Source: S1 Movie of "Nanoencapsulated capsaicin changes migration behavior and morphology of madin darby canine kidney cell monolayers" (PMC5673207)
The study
The authors make chitosan-coated nanocapsules, about 200 nm wide and positively charged, as carriers for capsaicin. They test how these and free capsaicin affect confluent layers of MDCK-C7 dog kidney epithelial cells, using label-free imaging, cell tracking and fluorescence.

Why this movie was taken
It compares four conditions side by side: untreated control (top left), free capsaicin (top right), unloaded nanocapsules (bottom left) and capsaicin-loaded nanocapsules (bottom right). Capsaicin is at 50 µM. Agents were added before recording began. There is no stain: grey values show quantitative phase from digital holographic microscopy (532 nm laser, 20x lens), which depends on cell thickness and refractive index. Contrast was enhanced. Fluctuating disturbances in the background come from laser coherence and small particles in the medium. The text says one hologram every 10 min for 18 h at 37°C; the printed clock runs from 0.00 to about 17.12 h. Scale bar 40 µm.

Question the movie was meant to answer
Do the cells' movement and the appearance of the layer differ between the four conditions over time, and if so, how?

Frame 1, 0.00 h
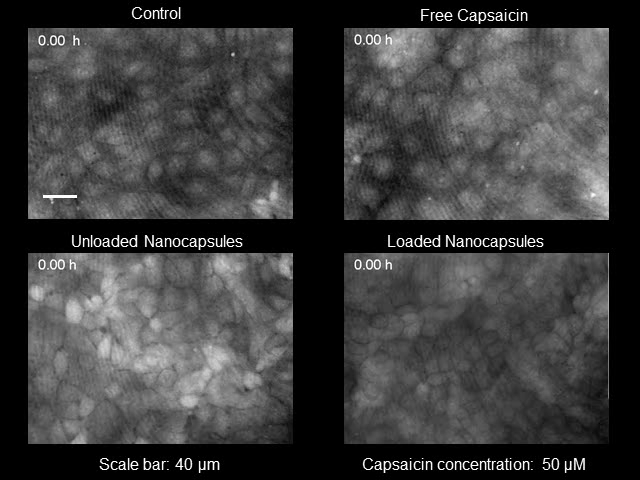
These are four confluent sheets of MDCK-C7 cells, a dog kidney line known for high electrical resistance. In such epithelia, tight junctions seal the gaps between neighbours, while adherens junctions coupled to actin hold the cells together yet let them shift and exchange places. Phase rises with thickness and refractive index, so it reports how each cell's mass is distributed.

The experiment asks whether capsaicin disturbs this sheet and whether its carrier matters. In other epithelial work, capsaicin loosens tight junctions reversibly with actin remodelling. Chitosan, being positively charged, sticks to the negative cell surface and can itself affect junctions, so unloaded capsules are an essential control.

At 0.00 h all four layers are continuous, with no obvious gaps. Control and free-capsaicin cells are mostly flat and spread, their thicker centres, probably over nuclei, fading into faint borders. In both nanocapsule layers thin low-phase lines outline many cells, and with unloaded capsules several compact, high-phase cells look rounded or domed, perhaps crowded, dividing or being extruded. Because the agents were already present, this could be an early response, but initial density, focus or contrast scaling could also explain it. Movement cannot be judged from one frame.

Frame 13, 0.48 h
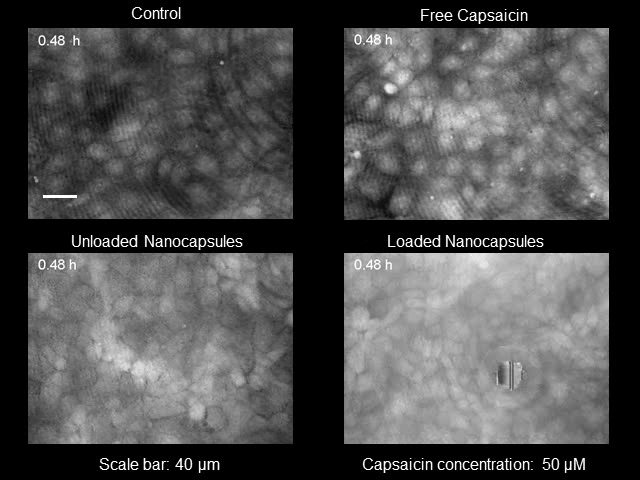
All four sheets stay continuous through the first half hour, so none of the treatments has caused visible gaps or mass detachment. Control cells keep roughly the same neighbours and shift only slightly, as expected of a confluent epithelium held by its junctions.

With free capsaicin, the thick cell centres stand out progressively more, and a few compact, high-phase cells emerge in one group. These cells may be rounding up or drawing their mass inward through actomyosin tension, although division or a focus change could look similar.

The unloaded-capsule layer reshapes: its scattered domed cells become fewer, leaving a curved ridge of thick cells. Some probably flattened back into the sheet. By 0.32 h one cell gains a sharp low-phase outline with small dark spots along it, as an early capsule effect would give; earlier holography of these cells reported such spots almost at once with unloaded capsules (PMC4429556).

The loaded-capsule layer travels most, about 15 µm as one sheet, through collective migration or stage drift. Its sudden loss of border contrast coincides with a phase-reconstruction error, probably at a floating particle, so it does not show junction loss. Tight-junction sealing cannot be read from phase.

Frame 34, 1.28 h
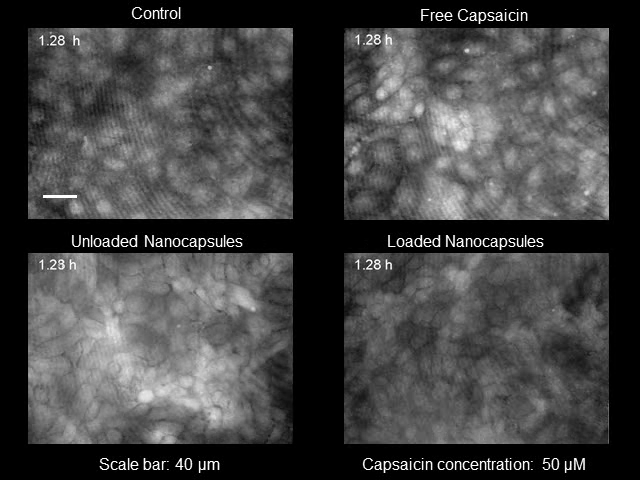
The loaded-capsule layer is the one that moves: it travels about 22 µm in 0.8 h, mostly as a sheet, while the others shift by about 5–11 µm. Collective migration would explain this, but so would stage drift. All four sheets remain continuous, and control cells again change little apart from a small common shift.

With free capsaicin, two bright compact cells sit side by side throughout and are still distinct at 1.28 h. They thickened as separate neighbours and no cleavage is seen, so they look domed rather than dividing. Nearby, thick cells gather into a lobed, domed cluster, perhaps through local contraction or crowding.

With unloaded capsules, the thick ridge breaks up and shifts while a round, high-phase cell appears within it. This suggests neighbours sliding past one another, although focus drift may exaggerate it.

Loaded-capsule cells regain clear outlines once the floating particle leaves, supporting the artefact reading. A chain of thick cells then stands out and fades, probably by flattening, though overall contrast also falls.

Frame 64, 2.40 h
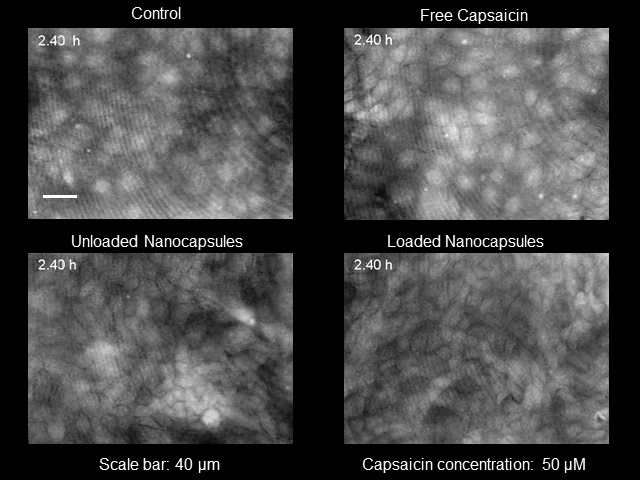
The sheets keep remodelling without opening, and divisions probably contribute even without capsaicin. In the unloaded-capsule layer, the round cell on the thick ridge stretches, becomes two small compact bodies by about 1.8 h and then merges into the sheet, as expected of mitosis and respreading. A second rounded cell appears nearby and stays compact for roughly an hour, so it may be held in mitosis or being extruded. Around it, the ridge gathers into a patch of small, outlined cells.

With free capsaicin, the domed cluster gradually flattens and thick centres become more evenly spaced, which weakens the idea of sustained contraction.

Loaded-capsule cells change most: the layer travels about 30 µm in 1.1 h, a compact cell forms and fades within about half an hour, and neighbours then look more elongated and curved. Parts of the sheet move at different speeds, as local sliding and junction remodelling would produce, although abrupt contrast changes exaggerate it.

Unloaded-capsule cells shift about 17 µm, control cells about 14 µm and free-capsaicin cells only about 4 µm. The loaded layer is therefore the most mobile, but a capsaicin-specific effect is not evident.

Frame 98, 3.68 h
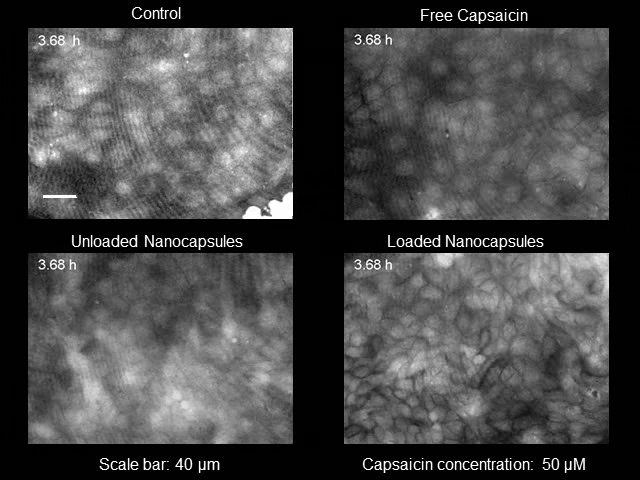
The capsaicin-loaded layer now diverges most clearly, travelling about 45 µm in 1.3 h while its cells become more sharply contoured and the sheet stays continuous. From about 2.6 h, thick cells line up into an arched ridge, which persists for over half an hour and breaks up by 3.68 h, leaving two compact cells touching at its end. Small polygonal and curved cells with deep low-phase outlines then fill much of the field. Cells probably pull their mass inward and dome between thinner borders as actomyosin tension and adhesions change; crowding or better focus could contribute, and the outlines do not prove junctions have opened.

Unloaded-capsule cells lose their outlines as thick patches shift and elongate, although the widespread blur suggests defocus. Their compact cell fades without a clear division, so its fate remains unresolved.

Free-capsaicin cells stay in place, and control cells shift about 18 µm together. A saturated, lobed mass enters the control field, probably debris or detached cells, and the accompanying contrast jump is not thickening. Free-capsaicin cells dim together, likely through rescaling.

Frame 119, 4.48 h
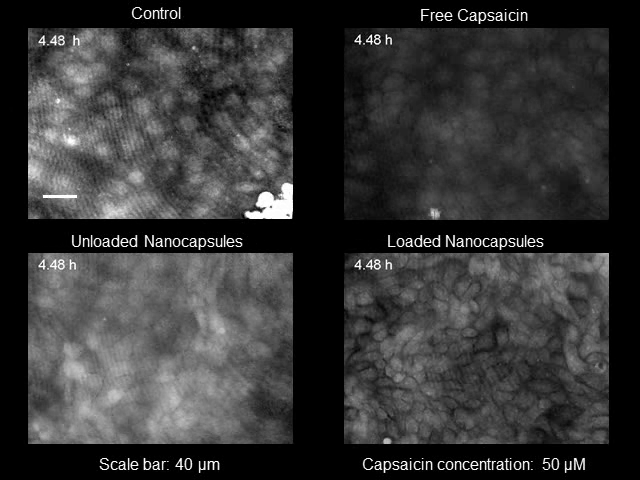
The capsaicin-loaded layer keeps remodelling as a continuous sheet while travelling about 35 µm in 0.8 h, and its sharply contoured state has now lasted as long, which argues against a passing focus change. Some cells stay compact and clustered, while others stretch into a curved, aligned stream along one side, clearest from 4.32 h. Neighbours probably slide along each other as actin tension and adhesions are remodelled; crowding could do the same. A small, round high-phase body appears at the field edge at 4.48 h, perhaps a rounded or extruded cell.

Unloaded-capsule cells also redistribute: one thick strip shortens and fades while an elongated one forms elsewhere. Blur hides their borders, so contour differences from the loaded layer remain uncertain.

Control cells keep their neighbours, and two adjacent compact cells persist, one brighter, without dividing. The lobed mass shifts together with the cells, so it probably rests on the sheet rather than floating. Free-capsaicin cells dim uniformly beside a persistent compact body, consistent with rescaling rather than thinning.

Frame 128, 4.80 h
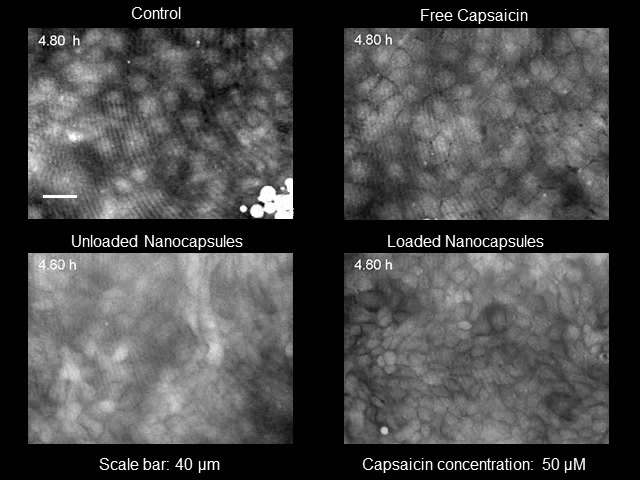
The free-capsaicin sheet proves to be intact: its cells had not thinned. Their centres and thin low-phase borders reappear all at once as the bright body slips past the field edge, which confirms that the earlier dimming was rescaling. The cells are broad, rounded and closely packed, shifted together by about 10 µm with their neighbours kept, so capsaicin alone has not mobilised this sheet.

Unloaded-capsule cells rearrange more. A short thick patch lengthens into a long strip while thick cells elsewhere shift less, so drift alone cannot explain it. Neighbours are probably sliding or being squeezed into a shared ridge.

In the loaded-capsule layer the deep outlines soften and the curved stream fades, perhaps as cells flatten, though overall contrast also drops. The sheet travels about 15 µm and the round body moves with nearby cells, suggesting it rests on or in the sheet.

Control cells keep their arrangement, including the compact cell and its dimmer neighbour, and no division is seen. The lobed mass resolves into separate spheres, as clustered rounded cells or debris would.

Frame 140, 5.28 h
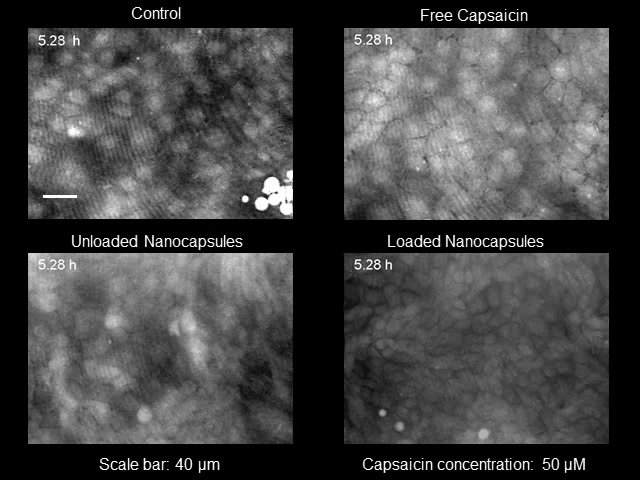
The unloaded-capsule layer changes most, as thick cells redistribute without opening the sheet. Its long ridge holds until about 5.12 h, then shortens into a few compact cells, while a curved chain of thick cells forms opposite. Cells in the ridge probably slid apart or flattened as local compression eased. One newly rounded, high-phase cell could be entering mitosis or being extruded; no division is visible yet.

In the loaded-capsule layer, two more round bodies join the first, entering one after another across the field edge rather than forming here. They advance in roughly the same direction as a recognisable cell pair, so collective migration or stage drift probably carries them. They may be detached, rounded cells, but are not clear evidence of capsaicin toxicity. Brightness rescaling contributes to the fading outlines.

Free-capsaicin cells dim and recover together, again through rescaling, and keep most neighbours. Polygonal borders sharpen around some domed cells, perhaps through contraction or better focus. Control cells and their spheres shift only slightly.

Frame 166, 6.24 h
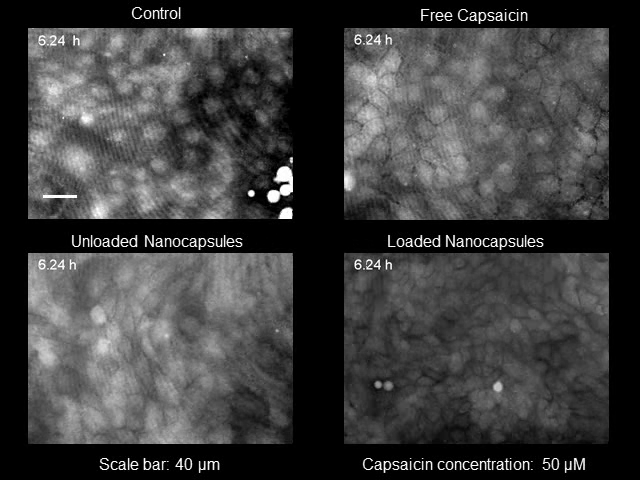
The loaded-capsule sheet travels about 45 µm in an hour, mostly as one layer but not rigidly. Its two smaller round bodies draw together from about 25 µm apart until they touch, while the third moves about 60 µm in a similar direction. Because their paths differ, stage drift cannot explain everything; the bodies are probably detached, rounded cells carried by the layer, though fluid or weak attachment could also move them. The sheet beneath stays continuous, with curved, outlined cells.

Unloaded-capsule cells also rearrange: their ridge disperses and many cells elongate into aligned streams, so this mobility does not require capsaicin. They divide as well. The newly rounded cell stretches into a dumbbell at 5.60 h and becomes two bodies by 5.76 h, which then respread. A second compact cell splits at 5.92 h into two lobes joined by a bridge, which separate by 6.08 h.

With free capsaicin, a compact cell becomes two touching bodies near 5.76 h that fade by 6.08 h, probably a division; surrounding cells shift about 14 µm together. Control cells also shift together, about 16 µm, with little neighbour exchange.

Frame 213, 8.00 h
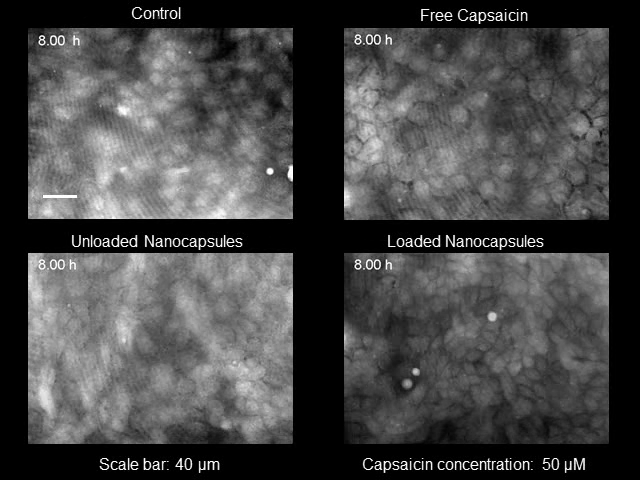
The capsaicin-loaded sheet keeps travelling, about 75 µm in 1.8 h, with shear inside it rather than clear rotation of the whole field. Its single round body moves about 85 µm at a steady pace, while the touching pair, lying over a thin low-phase area, moves less than half as far in a different direction and swivels, mostly after 7.36 h. A cluster of thick cells travels with the single body, supporting transport by the sheet beneath. Many once-elongated cells look more compact and polygonal by 8.00 h.

With unloaded capsules, a low-phase area opens from 6.56 h beside an upright stream of thick cells, yet cell centres remain visible inside it. This suggests locally stretched, thin cells rather than a hole, and it partly fills by 8.00 h as the stream bends inward.

Free-capsaicin cells mostly hold position, but from about 6.6–7.0 h short, deep low-phase openings appear between domed cells along one side and persist. Contraction with partial loosening of contacts is plausible.

Control cells and spheres shift roughly 30–40 µm together. Among them a smooth mound broader than a single cell centre stands out, perhaps crowded cells or a small fluid-lifted dome, as confluent MDCK sheets can form (PMC10690596).

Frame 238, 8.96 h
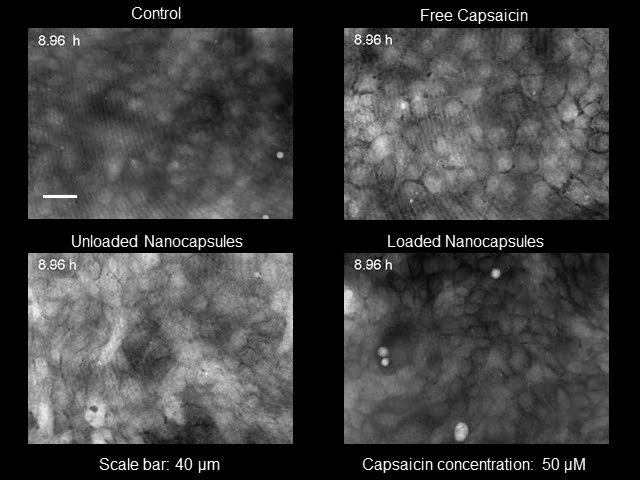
The free-capsaicin cells extend the domed, outlined state beyond one side, until low-phase borders frame many cells across the sheet. They probably contract and thin at their margins; better focus could sharpen this, and it does not prove leaky junctions. Most cells still hold their places.

A control cell appears to divide: its thick bar gives way to two bodies, split across the bar by 8.32 h, which then fade into the layer. This fits a metaphase plate separating. Neighbours shift modestly together, and their dimming is rescaling after the spheres leave.

The loaded-capsule sheet keeps flowing: the single body travels about 50 µm, while the pair moves about 40 µm in another direction and swivels more than a quarter turn. A larger, grainy oval body enters from the edge, perhaps a detached, dying cell or clump.

With unloaded capsules, the low-phase area deepens again, so the earlier filling was temporary. Its bordering stream curves. A thick cell gains a dark spot, perhaps a vacuole or a phase error.

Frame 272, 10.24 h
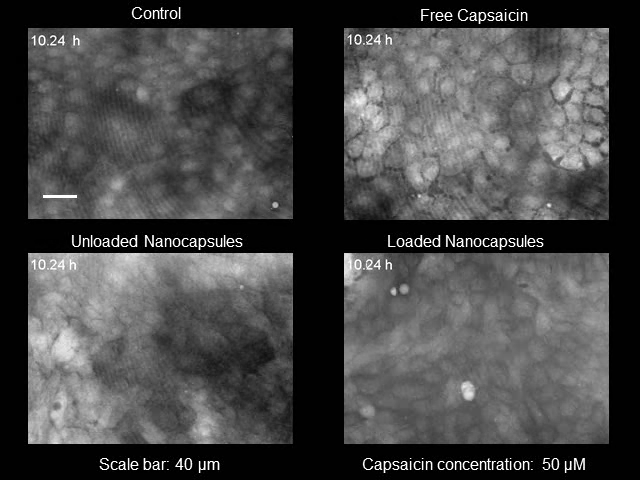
The free-capsaicin sheet is splitting into two states. Cells in two lateral patches stay sharply contoured and look thicker, with low-phase gaps widening between them, clearest from 9.60 h, while many central cells look smoother. The outlined state is therefore concentrating locally. Contraction with partial separation of cell margins would explain it; fluid lifting these patches could also bring their borders into focus. Leakiness remains unproven. Cells still divide here: one rounds up by 9.44 h, splits into two touching bodies by 9.92 h, and both flatten by 10.24 h.

In the loaded-capsule layer, the pair travels about 75 µm and turns nearly a quarter turn, the oval body moves about 50 µm broadly the same way, and the single body exits, consistent with continuing flow.

Unloaded-capsule cells shift about 40 µm: their stream and arch disperse and the low-phase region enlarges, exaggerated by uneven background phase. The dark spot travels with its cell, favouring a vacuole over a phase error. A small angular low-phase patch with sharp edges opens beside the stream from 9.44 h and shrinks by 10.24 h, so minor openings need no capsaicin.

Control cells shift modestly together.

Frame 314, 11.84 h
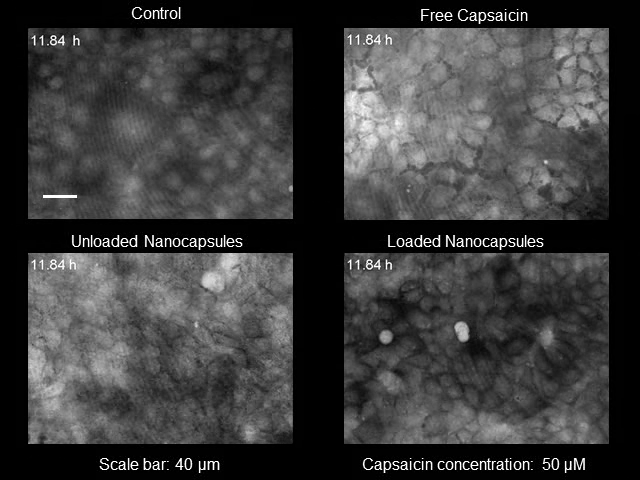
In the capsaicin-loaded layer a cell rounds up while its neighbours converge on it. It stands out from 10.72 h and is spherical by 11.04 h, with neighbours tapering toward it like spokes, then begins to elongate at 11.84 h. Mitotic rounding fits best, since dividing MDCK cells contract their cortex and push against neighbours (PMC4696517); extrusion of a dying or crowded cell remains possible, but neither division nor expulsion is shown yet. The touching pair leaves the field, while the rounded cell, the oval body and a new round body travel about 50–60 µm in a similar direction, so the sheet appears to carry them, though drift may contribute.

Free-capsaicin cells develop ragged low-phase gaps below the centre and in another cluster, while the lateral outlined patch shifts about 45 µm. A lens-shaped gap beside one domed cell persists throughout. Margins are probably retracting locally, though thin lamellae may still bridge them.

Unloaded-capsule cells regain fine outlines as the low-phase region partly evens out; a rounded mass appears near the edge by 11.52 h, origin unclear. Control cells shift modestly around their broad mound and show no comparable gaps.

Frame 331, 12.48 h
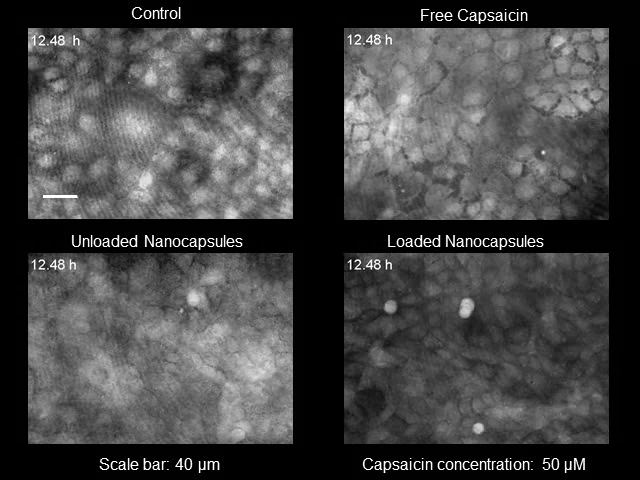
The capsaicin-loaded sheet divides its rounded cell. The cell stretches into a dumbbell at 12.00 h, separates into two bright lobes joined by a narrow neck by 12.16 h, and both fade into the layer by 12.48 h, as daughters respreading after cytokinesis would. Loaded capsules therefore do not stop mitosis, and the spoke-like neighbours were probably yielding to a dividing cell. The flow continues: the single body and the oval body, now visibly two-lobed, each travel about 30–35 µm, and another round body enters from the edge by about 12.2 h. A low-phase patch appears near the opposite edge, perhaps a thinned area or small gap.

With unloaded capsules, the rounded mass moves about 30 µm and narrows to a compact body, possibly a contracting or mitotic cell, while a small particle closes in on it.

Free-capsaicin cells keep their gaps in the lateral patch, where some borders are now beaded with small round dark spots; those below the centre look shallower by 12.48 h, as though margins partly respread. One cell rounds up.

A control cell also becomes compact; the sudden overall brightening is rescaling as the edge body leaves.

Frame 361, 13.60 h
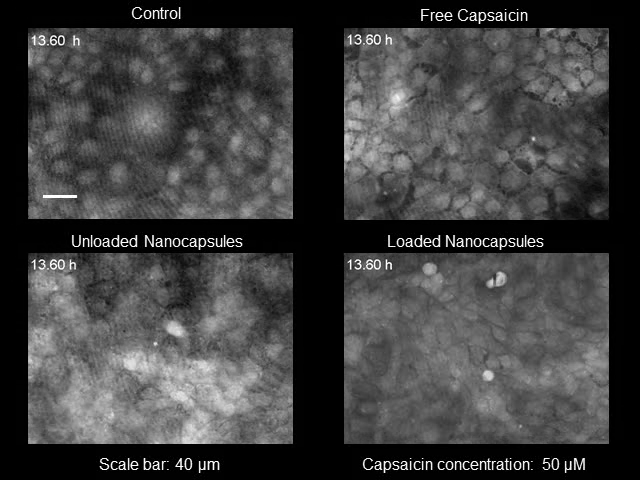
With capsaicin-loaded capsules, the sheet keeps flowing, but not as a rigid unit. Over 1.1 h the single body and the newer round body each travel about 65 µm and the two-lobed oval body about 50 µm, in somewhat different directions, so stage drift cannot account for it all. A crack-like low-phase gap is visible beside the newer round body by 13.44 h. The dark split in the oval body is probably a phase error, and the sheet's sudden greying is rescaling.

Free-capsaicin cells hold the lateral gaps, and those below the centre deepen again by about 12.8 h. By 13.60 h another group has wider, ragged gaps around a central cell, consistent with margins retracting while contacts partly hold. In the lateral patch, round dark spots a few micrometres wide lie inside cells and travel with them, so they are probably vacuoles, not gaps.

The unloaded-capsule body splits into two lobes at 13.28 h, as in cytokinesis, but they close into one oval by 13.60 h, leaving division uncertain. Control cells shift about 15–20 µm together around a smooth mound roughly 40 µm wide; the compact cell dims without visibly dividing.

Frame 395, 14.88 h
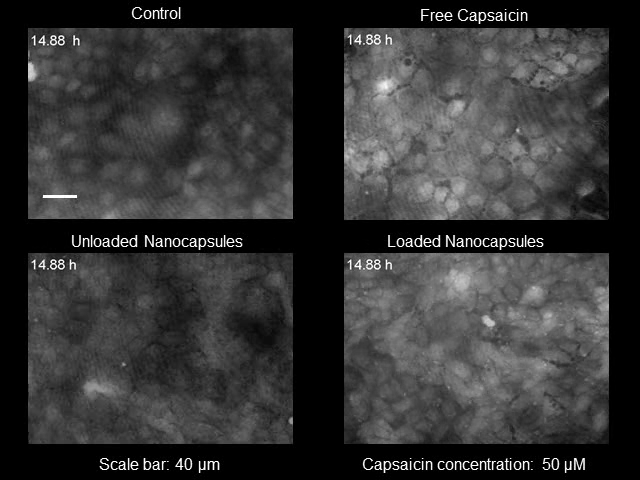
The loaded-capsule sheet now develops discrete low-phase slits between elongated cells on one side, visible from 14.24 h and persisting to 14.88 h. Margins there are probably retracting or being pulled apart by the flow, somewhat as with free capsaicin, but thin lamellae may still bridge them. The newer round body travels about 65 µm, turns angular at 14.40 h and is two-lobed by 14.56 h without respreading, which could be division or the blebbing of a dying cell. The other round body and then the oval body leave the field, and the cells brighten through rescaling.

With unloaded capsules, the oval body rounds, fades and merges into the layer by about 14.1 h, so it was an attached cell respreading, possibly after division. Nearby thick cells condense, then stretch into a strip, moving about 45 µm alongside the small particle, which apparently rides on the sheet.

Free-capsaicin cells keep the gaps in the lateral patch, while those around the central cell narrow. A crescent gap opens elsewhere, then narrows, suggesting reversible margin retraction. Ring-like spots inside cells persist with their cells, as vacuoles would.

Control cells shift modestly; their dimming is rescaling.

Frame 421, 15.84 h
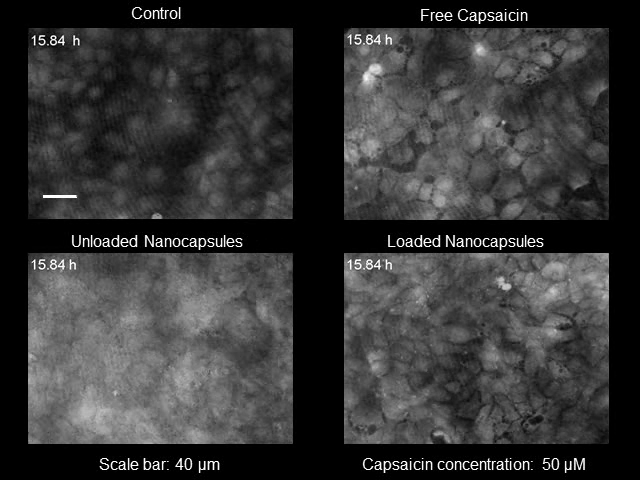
The loaded-capsule layer now shows two kinds of low-phase opening. Slits between cells persist as they travel about 40 µm alongside the two-lobed body, which fits both being carried by the sheet; margins retracting under tension would explain them, though thin lamellae may still span them. A cluster of rounded, sharply bounded holes enters from the field edge by 15.36 h, many inside single cells and ringed by thick cytoplasm, which fits vacuoles better than gaps. The body's lobes separate, but daughters, blebs and paired debris remain possible.

Free-capsaicin cells open wide angular gaps, especially left of centre, where one cell body becomes nearly surrounded, so margin retraction looks more sustained. One high-phase cell becomes two adjacent bodies by 15.68 h, perhaps through division, and another stays compact.

With unloaded capsules, the thick strip rounds up, then spreads and fades; a second thick patch does likewise. No comparable gaps are visible, though blur could hide fine ones. This favours capsaicin as the cause of the openings, although earlier holography also reported dark spots with unloaded capsules (PMC4429556). Control cells shift about 10 µm.

